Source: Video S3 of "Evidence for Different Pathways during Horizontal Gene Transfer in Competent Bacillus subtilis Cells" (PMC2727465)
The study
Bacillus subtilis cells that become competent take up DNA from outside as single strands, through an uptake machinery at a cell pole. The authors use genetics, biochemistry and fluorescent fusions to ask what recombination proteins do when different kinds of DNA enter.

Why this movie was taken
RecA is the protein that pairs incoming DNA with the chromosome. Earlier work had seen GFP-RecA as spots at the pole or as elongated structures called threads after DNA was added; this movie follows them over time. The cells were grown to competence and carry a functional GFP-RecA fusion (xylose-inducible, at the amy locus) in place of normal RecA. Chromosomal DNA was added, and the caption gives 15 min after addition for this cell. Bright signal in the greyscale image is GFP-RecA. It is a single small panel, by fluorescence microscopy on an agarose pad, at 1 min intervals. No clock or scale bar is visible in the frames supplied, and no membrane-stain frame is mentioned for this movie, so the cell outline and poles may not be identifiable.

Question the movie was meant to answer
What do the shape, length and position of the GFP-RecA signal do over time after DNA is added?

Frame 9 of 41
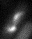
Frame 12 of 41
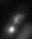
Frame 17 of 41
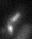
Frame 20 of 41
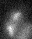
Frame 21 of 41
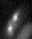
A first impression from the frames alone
RecA repeatedly alternates between two linked assemblies and one continuous thread. Seen: two dense regions with a dim bridge (frames 9-24), then filling of the bridge into one thread (26-31), then two assemblies again (33-37), then a continuous thread (39-41). The neighbour keeps a clear edge through frames 25-30 and 35-41, so blur of the whole field does not explain the main switches. Inference: one lasting DNA track may be loaded unevenly and reversibly, or two filaments may align and separate. Two successive cycles in one cell suggest a reversible arrangement rather than one-way assembly, but local tilt of part of the filament remains possible. One cell cannot show periodicity.

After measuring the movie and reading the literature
A RecA thread's joint dims, fills, dims again
In 1 of 5 RecA threads measured after DNA uptake, the faint joint between two bright pieces filled in, dimmed and filled in again within about 15 minutes, but no focus stack exists to show that the protein itself, and not its tilt through focus, changed.

The test that this claim most needs, a z-stack showing that the joint does not simply tilt out of focus, cannot be run on these movies. Nor was DNA labelled. What follows is one thread of five measured.

After competent Bacillus subtilis takes up DNA, RecA builds threads from a cell pole. In S3 the joint between two bright pieces is dim in frames 7-24 (0.42-0.66 of the weaker piece, two blurred frames aside), fills in frames 26-31 (0.77-0.95), dims in 32-37 (0.49-0.58, blurred frame 34 aside) and fills in 39-41 (0.81-0.98). That is two fillings and one return between them. The states stay apart under nine of nine analysis settings, narrowly in one.

The first reader's wording is too strong. The thread is rarely continuous: only 2 of 9 closed frames match a simulated unbroken thread, and the rest match a leftover gap of about one pixel. Nor do the pieces part: the joint never falls below 0.42, while truly separate pieces in S1 mostly give 0.14-0.30, and an S1 thread that looks linked gives 0.53-0.63. The neighbour, offered as a focus control, has its softest edge at the first closing.

Whole-field blur is rejected, because it would widen the thread and the width is steady. Local tilt is not rejected. In frames 32-37 the joint regains less light across its width than a simulated local blur predicts, but in frames 7-24 it regains nearly as much. I give a real change in RecA at the joint about 55% and tilt about 35%. Reloading on one DNA track and approach of two filaments cannot be told apart: peaks draw closer in the second closing, yet not in frames 28 and 30 of the first.

No other thread repeats the sequence. S1 fills once and then separates for good; S2 and both S4 threads do not divide, though the S4 threads are short.

The source paper reports two separate structures arising in S1 and threads that change every minute, but does not describe S3 or any rejoining. The nearest paper I opened, PMC9769622, reports RecA threads splitting into shifting pieces at DNA breaks, dependent on ATPase activity. What is left as new is the return of one joint in one thread: a small case of known RecA thread remodelling.

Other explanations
1. Local tilt or bending of the joint out of focus, about 35%. For: neighbour contrast is lowest (0.36) in frames 26-30 while the upper segment is narrowest (1.68); the joint is wide or unfittable in much of 13-24; in frames 7-24 the ratio rises from 0.56 to 0.69 when light is summed across, close to what a local blur does (+0.15 to 0.20). Against: in frames 32-37 it rises by only about 0.05; the joint is as narrow as the ends in 9, 10, 12, 32, 37 (1.86-2.2); the second closing comes with the neighbour sharp. The blur model is crude.
2. Whole-field blur, under 5% for the main switches: it needs sigma 2-2.5 pixels, widening the thread to about 2.7-3 pixels, not seen. It does explain frames 4, 20, 23, 34.
3. Noise, tracing or parameter choice, under 3%: checks.
4. Bleaching, under 2%: one-way, but adds noise late.
5. Two cells or a septum, about 5%: no outline for S3.

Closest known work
Nearest, PMC9769622 (opened, passages): B. subtilis RecA at double-strand breaks, z-stack structured illumination every 20 s. Same: 'threads frequently extend until they split into several entities, which can shift'; the ATPase mutant K70R loses this. Differs: breaks, not DNA uptake; no rejoining found in the passages searched.
PMC2727465 (opened, source): one separation into two structures, growth and shrinkage; no rejoining.
PMC8443446 (opened, passages): E. coli RecA filaments at breaks, dynamic over tens of seconds.
PMC7031210 (opened, passages): B. subtilis threads after damage, 5 min intervals; no splitting or merging found.
PMC6028544, PMC6363387: abstract openings only.
PMC2171471 (2005 RecA filament paper): tried, not in the open collection, so earlier reports of rejoining are untested.
Left as new: only the return of one joint, in one thread.

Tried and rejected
Absolute intensity against the neighbour: frames are rescaled and the neighbour moves through the patch. Joint width as a focus measure: fits hit the bound where the joint is faint. Straight-axis profile: used for peak positions only. First S4 trace: low values at 29-31 and 36-40 were the tracer crossing to a neighbouring spot; replaced by a single-component trace of both threads. The claim that S1 starts as closed and simply opens was dropped: its ratio begins at 0.53 and rises first.

